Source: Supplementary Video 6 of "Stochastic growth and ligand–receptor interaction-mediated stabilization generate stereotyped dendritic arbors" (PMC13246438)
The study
The authors work on PVD, a C. elegans sensory neuron with a large branched dendritic arbor. They ask how the dendritic guidance receptor DMA-1 and its extracellular ligands (SAX-7, MNR-1, LECT-2, made by surrounding tissues) affect the behaviour of dendritic branches, using live imaging of receptor and ligand mutants.

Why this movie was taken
It is one of a set comparing wild type and mutants at the L3 and L4 larval stages. Here the worm is a lect-2(null) mutant at L3, mounted live in levamisole under an agarose pad. Single greyscale panel showing labelled PVD; the exact fluorescent marker is not stated for this movie. Spinning disk confocal, 40x oil objective; frames are maximum projections of 12 planes (0.75 µm steps), one every 90 s. The printed clock (read as min:s) runs from 00:00 to 120:00. Scale bar 5 µm. By the paper's convention, anterior is left and ventral is down.

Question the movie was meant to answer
How do PVD dendritic branches behave over time in an L3 animal lacking LECT-2?

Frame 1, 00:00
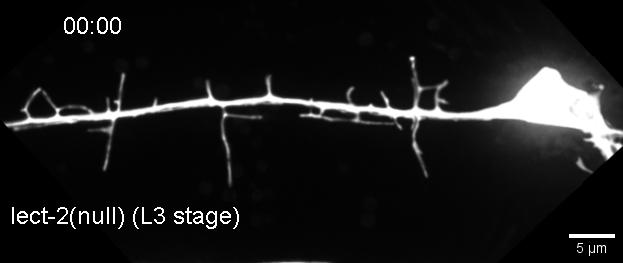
PVD is a mechanosensory and cold-sensing neuron that spreads its dendrites between the worm's epidermis and body-wall muscle. From the cell body, at the posterior end here, the thick primary dendrite runs anteriorly along the flank. In wild type, secondary branches grow dorsally and ventrally from it, turn into tertiary branches at the muscle border, and then give rise to quaternaries, forming the "menorahs". Other work shows that epidermal SAX-7 and MNR-1, together with LECT-2 secreted mainly by muscle, form a complex that engages DMA-1 on the dendrite (PMC5079751), and that DMA-1 and its partner HPO-30 link to actin regulators that drive outgrowth. This null animal keeps the receptor but lacks one ligand component, so the movie tests what branches do when the full guidance complex cannot assemble.

The neuron can clearly still initiate branches: the primary dendrite bears many short stubs and a few processes about 6–8 µm long, mostly ventral. None ends in an organised T-shaped menorah. Several neurites instead bend back, run alongside the primary, or form small loops, as if growing without a defined path. One frame cannot say whether menorahs are missing because branches grow poorly, retract often or fail to turn in the right place; the time course should separate these.

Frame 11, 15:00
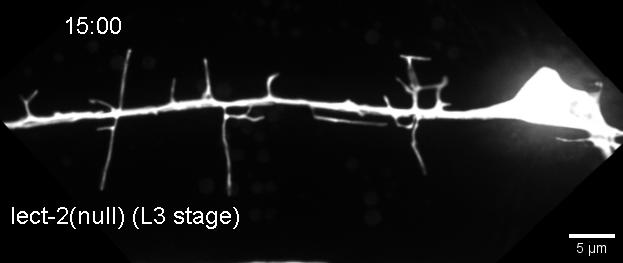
Without LECT-2, PVD's branches still grow vigorously, but much of the new growth is soon lost. The far-anterior dorsal branch barely moves for about 7 minutes, then adds roughly 2.5 µm by 12:00. Its ventral partner and the dorsal branch opposite the second ventral process also lengthen. Meanwhile, a side branch on the first ventral process more than doubles to about 6 µm by 03:00, then shrinks to a stub, mostly between 12:00 and 15:00. Between the two ventral branches, a dorsal stub bends along the primary, loops back, collapses by 10:30 and gives way to an upright branch just over 2 µm long.

Contacts between neurites change too. The anterior loops open or flatten, and the neurite beside the primary loses its cross-links by 07:30, keeping only its anterior attachment. Near the T, a ventral sprout meets the neighbouring ventral branch by 03:00 and stays as a loop.

So actin-driven outgrowth appears intact. What seems weak is stabilisation. In other work, DMA-1 that cannot bind ligand still drives disordered outgrowth, while ligand binding stabilises branches (PMC12680191). Failure is not absolute: near the soma, a dorsal branch forms a T at its tip by 03:00 and keeps it, but the arms stay short, suggesting that tertiary-like turning can begin without LECT-2.

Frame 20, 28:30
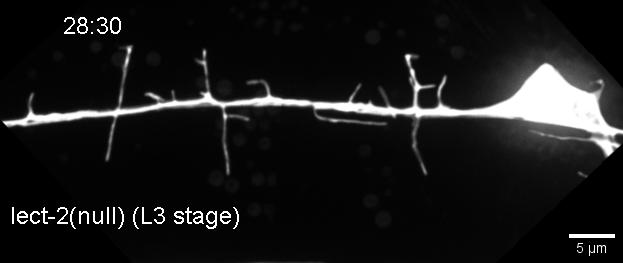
PVD keeps growing new branches without LECT-2, but withdrawal now reaches branches that had looked established. The two long anterior ventral branches lose about 2–3 µm each, the more anterior one mostly by 19:30. Near the soma, the T's posterior arm holds until 24:00, then roughly halves by 27:00. That weakens my earlier reading that the T is kept: turning can begin here, but the arms do not reliably hold.

Neurites also separate from one another. The ventral loop opens between 21:00 and 24:00, and the link between the two dorsal branches opens by 27:00, leaving a free stub on the T's stem. Contact-dependent self-avoidance is known in PVD (PMC6605669) and could contribute, but these contacts lasted many minutes, so weak anchoring is just as plausible.

Growth continues alongside. Ventral to the soma, a stub on the adjacent process, possibly the axon, extends anteriorly to about 6 µm by 27:00. The dorsal branch opposite the second ventral process reaches about 5 µm and forks by 18:00. A dorsal branch anterior to the T reaches about 3 µm by 19:30, then partly shortens, while the hooked mid-dendrite branch shrinks to a stub by 24:00 and regrows bent anteriorly. Tips probably retain the outgrowth machinery but lack ligand engagement to hold them.

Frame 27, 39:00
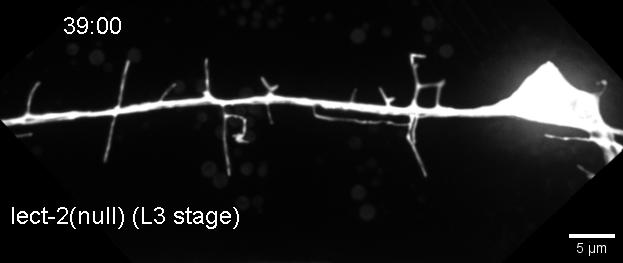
PVD keeps making exploratory arms without LECT-2, but even tertiary-like ones fail to hold. The far-anterior dorsal branch sends out two anterior arms that each reach about 4 µm by 31:30. Both are gone by 36:00 except for a tiny stub, and the stem then loses just over 1 µm. Its ventral partner regrows about 2 µm by 34:30, then gives much of it back. The hooked mid-dendrite branch falls to a stub by 36:00, regrows by 37:30, and is forked by 39:00. Rebuilding within 90 s suggests that outgrowth machinery, probably actin-based, remains at the site, while the tip lacks durable ligand anchorage.

Other growth persists but wanders. The side branch on the second ventral process turns ventrally by 33:00, then zigzags into a hook. The neurite beside the primary holds until about 36:00, then extends about 2 µm to meet, or at least overlap in projection, the ventral branch below the T.

Some sister neurites tolerate closeness. Between 30:00 and 33:00 a second strand extends along the branch below the T and then lies beside it, and the dorsal link near the T reforms by 33:00 and lasts through 39:00. If these are true contacts, they weaken rapid self-avoidance as the explanation for the earlier openings.

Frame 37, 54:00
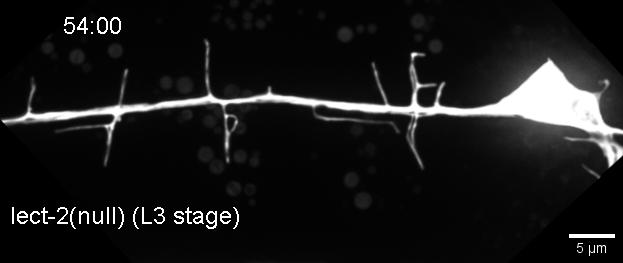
Without LECT-2, PVD still grows in bursts, and some of the new branches now persist. The branch just anterior to the T gains about 3.5 µm between 42:00 and 43:30, then holds near 5 µm. The more anterior ventral branch sends out an arm that is nearly 4 µm long when first seen at 42:00, reaches about 6 µm by 43:30 and stays. That qualifies my claim that tertiary-like arms fail to hold: some last at least 10 minutes. This one runs close beside the primary, so growth and short-term retention probably survive better than correct placement.

Elsewhere turnover continues. The mid-dendrite fork loses an arm, re-forks, then shrinks to a stub. The hooked side branch meets its parent process by 40:30, closing a loop, while sprouts from the primary reach down to join it as a mesh. The sprouts withdraw by 51:00 and the loop tightens. Ventral to the soma, the earlier filament has shortened to a few micrometres.

The dorsal link and the ventral neurite contact both open between 42:00 and 43:30. The ventral neurite withdraws about 2 µm, then by 54:00 regrows with a ventral turn. Delayed self-avoidance fits this, but weak anchoring remains possible, and the paired strands below the T stay side by side.

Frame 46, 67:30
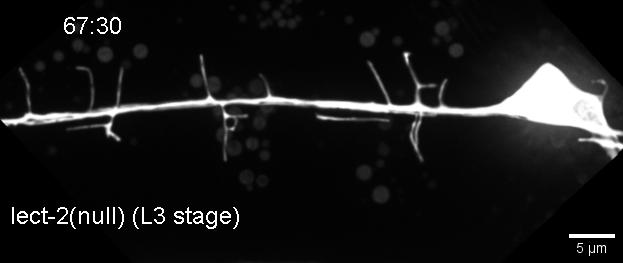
PVD starts new branches while dismantling others at the same time, so without LECT-2 growth and retraction look locally controlled rather than switched together. Along the anterior primary, a dorsal branch appears between 58:30 and 60:00, reaches about 6 µm by 61:30, and ends with a short anterior turn. The mid-dendrite stub stays quiet until 63:00, then regrows about 2 µm, again bent anteriorly. The looped ventral process also adds a posterior arm by 66:00.

Meanwhile, the more anterior ventral branch steadily loses roughly half its length and ends in a small posterior hook. Its arm, which I described as persisting, loses about 1 µm but still survives. The T's remaining posterior arm shrinks to a knob by 66:00, so that early tertiary-like turn has now largely failed.

The neurite beside the primary abandons its ventral turn and runs straight, without rejoining the branch below the T. Probably its tip lacks a ligand track to follow, though self-avoidance could also keep it apart. The dorsal branches' shared tilt late on is probably body movement.

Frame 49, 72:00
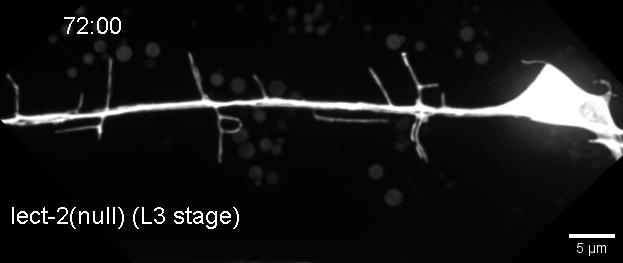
PVD's capacity to start processes extends to the cell body. At the soma's dorsal apex, where a tiny spike had stood from about 40:30 into the 50s, a thin filament is barely visible at 70:30 and reaches about 2.5 µm anteriorly by 72:00. Such speed suggests an actin-driven, filopodium-like protrusion, so loss of LECT-2 has not blocked initiation. The study's receptor-null recording also shows a soma filament, so this kind of protrusion may not need DMA-1.

Along the anterior dendrite, loss outweighs gain. The dorsal branch formed around 60:00 loses its anterior turn by 70:30, then about half its remaining length within 90 s, so it had a fast growth phase but no lasting hold. The more anterior ventral branch withdraws its posterior hook, while its arm along the primary persists. On the next ventral process, the posterior arm bends back and the small ring becomes a wider D-shaped loop, showing growth that turns toward sister dendrite instead of forming a menorah.

Near the soma, the T stem's side stub extends to meet or nearly meet the neighbouring dorsal branch at 70:30; both are shorter and clearly apart by 72:00. This quicker separation favours self-avoidance more than the earlier contacts did, though coincident retraction remains possible and the paired strands below the T have not parted.

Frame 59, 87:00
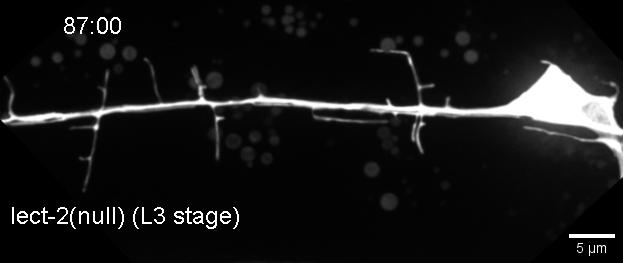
PVD keeps exploring in fast bursts, and the fastest reuses an old site ventral to the soma. The stub left by the earlier filament on the adjacent process, possibly the axon, becomes a roughly 8 µm filament between 82:30 and 84:00, then loses about 1 µm. That speed suggests filopodium-like extension, though some of its length could have swung into the imaged volume. The soma's dorsal filament instead beads and shortens.

The T stem grows a new, sharply turned anterior arm of about 4 µm by 84:00 and holds it to 87:00. Turning can therefore recur here without LECT-2, even after earlier arms failed.

The anterior ventral branch regrows to about 8–9 µm, leaving a side stub near its former bend, while its long-lived arm shortens from about 4.5 to under 3 µm after 84:00. The mid-dendrite branch jumps from about 2 to nearly 6 µm between 76:30 and 78:00 and is a stub by 84:00. The branch anterior to the T collapses more gradually as a new dorsal branch grows further anteriorly, opposite neither ventral process but between them. The branch below the T also shortens.

The D-shaped loop opens by 75:00 and is a stub by 76:30, so it had not fused; self-avoidance or weak anchoring could explain its release.

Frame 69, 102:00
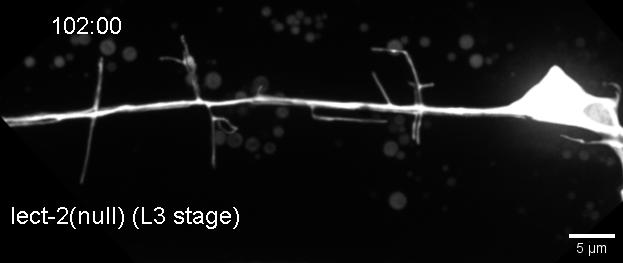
PVD loses and gains branches side by side, so turnover without LECT-2 still looks governed by each branch locally. The slender dorsal branch between the two ventral processes holds near 5 µm to 91:30, then is gone by 94:30. Close by, the dorsal branch opposite the second ventral process extends to about 6 µm, forks by 94:30 and stays forked to 102:00. The far-anterior dorsal branch throws out an anterior arm of about 4 µm that is full length at 88:30 and a stub by 90:00. The mid-dendrite site makes only a spike of about 2 µm at 90:00, then a smaller stub. The branch anterior to the T adds about 3 µm within 90 s, while the branch below the T shortens until it matches the strand beside it. A further dorsal branch dwindles at the anterior edge of the view.

The second ventral process shows repeated initiation at one site: its posterior arm extends by 90:00, shrinks to a stub by 94:30, then returns as two sprouts that curl into a loop. The anterior ventral branch loses its long-lived arm, shortens, and regrows.

Retention still varies: the T's turned arm has lasted about 18 minutes, and the neurite beside the primary barely changes, perhaps held by residual adhesion. Ventral to the soma, the filament thins, briefly shows two tips, and roughly halves, consistent with an unanchored protrusion.

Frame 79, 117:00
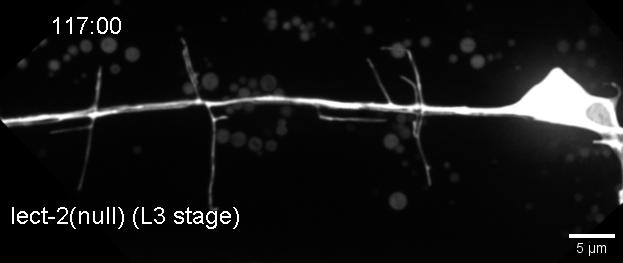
PVD now invests mostly in its ventral branches, which lengthen without LECT-2 but still end without menorahs. The branch below the T adds about 3 µm between 103:30 and 105:00, outgrowing the short strand beside it, and at about 8 µm by 109:30 has roughly doubled, then holds. The second ventral process grows in two steps to about 11 µm by 112:30, and the anterior one gains about 3 µm between 106:30 and 109:30, then gives back 1 µm. This staggered timing fits local control, and straight extension seems less dependent on LECT-2 than turning or retaining arms.

Small arms remain short-lived. The forked dorsal branch opposite the second ventral process loses its arm by 106:30, the mid-dendrite stub disappears, a forked sprout from the primary lasts only minutes, and the curled loop becomes a straight arm that halves after 114:00. The T stem gains an anterior side arm by 103:30, while the posterior stub left from its old dorsal link shrinks away. Yet an arm of nearly 5 µm appears after 114:00 beside the anterior primary, where the long-lived arm was lost, perhaps through renewed actin assembly at a favoured site.

The T's turned arm survives past 30 minutes, though slightly shorter, while the filament ventral to the soma retracts to a stub.

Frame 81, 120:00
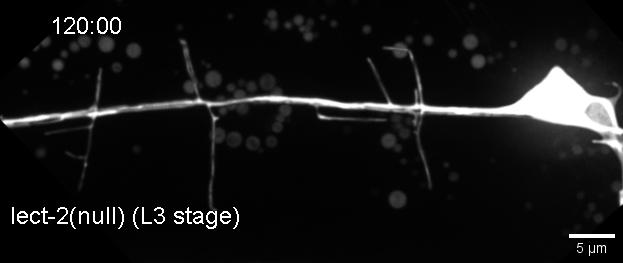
PVD is still starting and dismantling arms in the last minutes, so two hours of branching without LECT-2 have not settled into a stable arbor. The anterior ventral branch sprouts a new anterior arm of about 2 µm between 118:30 and 120:00. The arm beside the primary, closer to that branch's base, adds about 0.5 µm and then holds. Initiation at a fresh site on the shaft within 90 s again suggests rapid, probably actin-driven protrusion.

Nearby sites lose ground over the same interval. The posterior arm of the second ventral process shrinks from about 1.5 µm to a knob, mostly by 118:30, and the T stem's anterior side arm pulls in from its outward reach to lie against the stem. The T's turned arm has lasted about 36 minutes, and the neurite beside the primary is unchanged, so retention is unreliable rather than absent.

Over the whole movie, growth persists but no menorah forms. That fits missing ligand guidance and anchorage. In the study's wild-type L3 recording, several branches turn into Ts that persist over the same two hours, although one animal of each cannot establish how often branches retract.

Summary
PVD builds its arbor by extending branches, probably actin-driven, and retaining those whose tips engage guidance ligands. In other work, LECT-2 joins SAX-7 and MNR-1 in the complex that binds DMA-1 (PMC5079751), and DMA-1 that cannot bind ligand still drives disordered outgrowth (PMC12680191). Without LECT-2, this PVD kept initiating branches for two hours but organised none into a menorah. A T formed by 03:00, lost half its posterior arm by 27:00 and had largely failed by 66:00. Two arms of about 4 µm vanished between 31:30 and 36:00, while another branch gained about 3.5 µm within 90 s (42:00–43:30). One branch often grew while its neighbour shrank, suggesting local control. Some processes wandered into hooks or loops that later opened (39:00–76:30). Retention was uneven: the T stem's later arm lasted from 84:00 to the end, and the neurite beside the primary persisted throughout, though its length changed. Late growth favoured ventral branches, one reaching about 11 µm by 112:30. Roughly ten dorsal processes at 00:00 became four main ones at 120:00.

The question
In this lect-2(null) L3 animal, PVD branches are highly dynamic: they start readily, extend in bursts, often retract, and regrow near the same sites without building a stable, patterned arbor. The movie shows this clearly, for example in the arms lost by 36:00, the dorsal branch that reaches 6 µm by 61:30 and is gone by 81:00, and the new arm at 118:30–120:00. The study's wild-type L3 recording is a useful contrast: several branches turn into Ts that persist. After an hour, roughly half of the side-branch length is still in place here, against roughly four-fifths there. This fits missing guidance and anchorage, and in other work non-binding DMA-1 also makes tips grow and retract more (PMC12680191). With one animal of each, and neither DMA-1 nor ligands visible, the movies cannot say how general the difference is or why branches let go.

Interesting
First, branches regrow repeatedly at the same sites: mid-dendrite (36:00–37:30, after 63:00, 76:30–78:00), on the second ventral process, and ventral to the soma (6 µm by 27:00, about 8 µm again at 84:00). Local actin regulators or residual receptor may mark them. I am fairly sure of the recurrence, not the cause. Imaging F-actin and DMA-1 together, and comparing regrowth positions with randomised ones, would test this.

Second, the neurite beside the primary outlasts most small branches. Residual adhesion, perhaps through SAX-7, or a stabilising microtubule could hold it. Persistence is clear; either mechanism is a guess. Microtubule imaging and severing the neurite's attachment, or removing SAX-7 as well, could distinguish them.

Third, touching neurites sometimes separate after many minutes and sometimes much faster (70:30–72:00), while two strands below the T lie side by side from 33:00 until nearly the end. This could be variable self-avoidance or coincidental retraction, and projections may create false contacts. My confidence is low. Finer z-sampling, matched retraction rates for untouched tips, and loss of UNC-6/netrin–UNC-40 signalling, implicated in PVD self-avoidance (PMC6605669), would help.

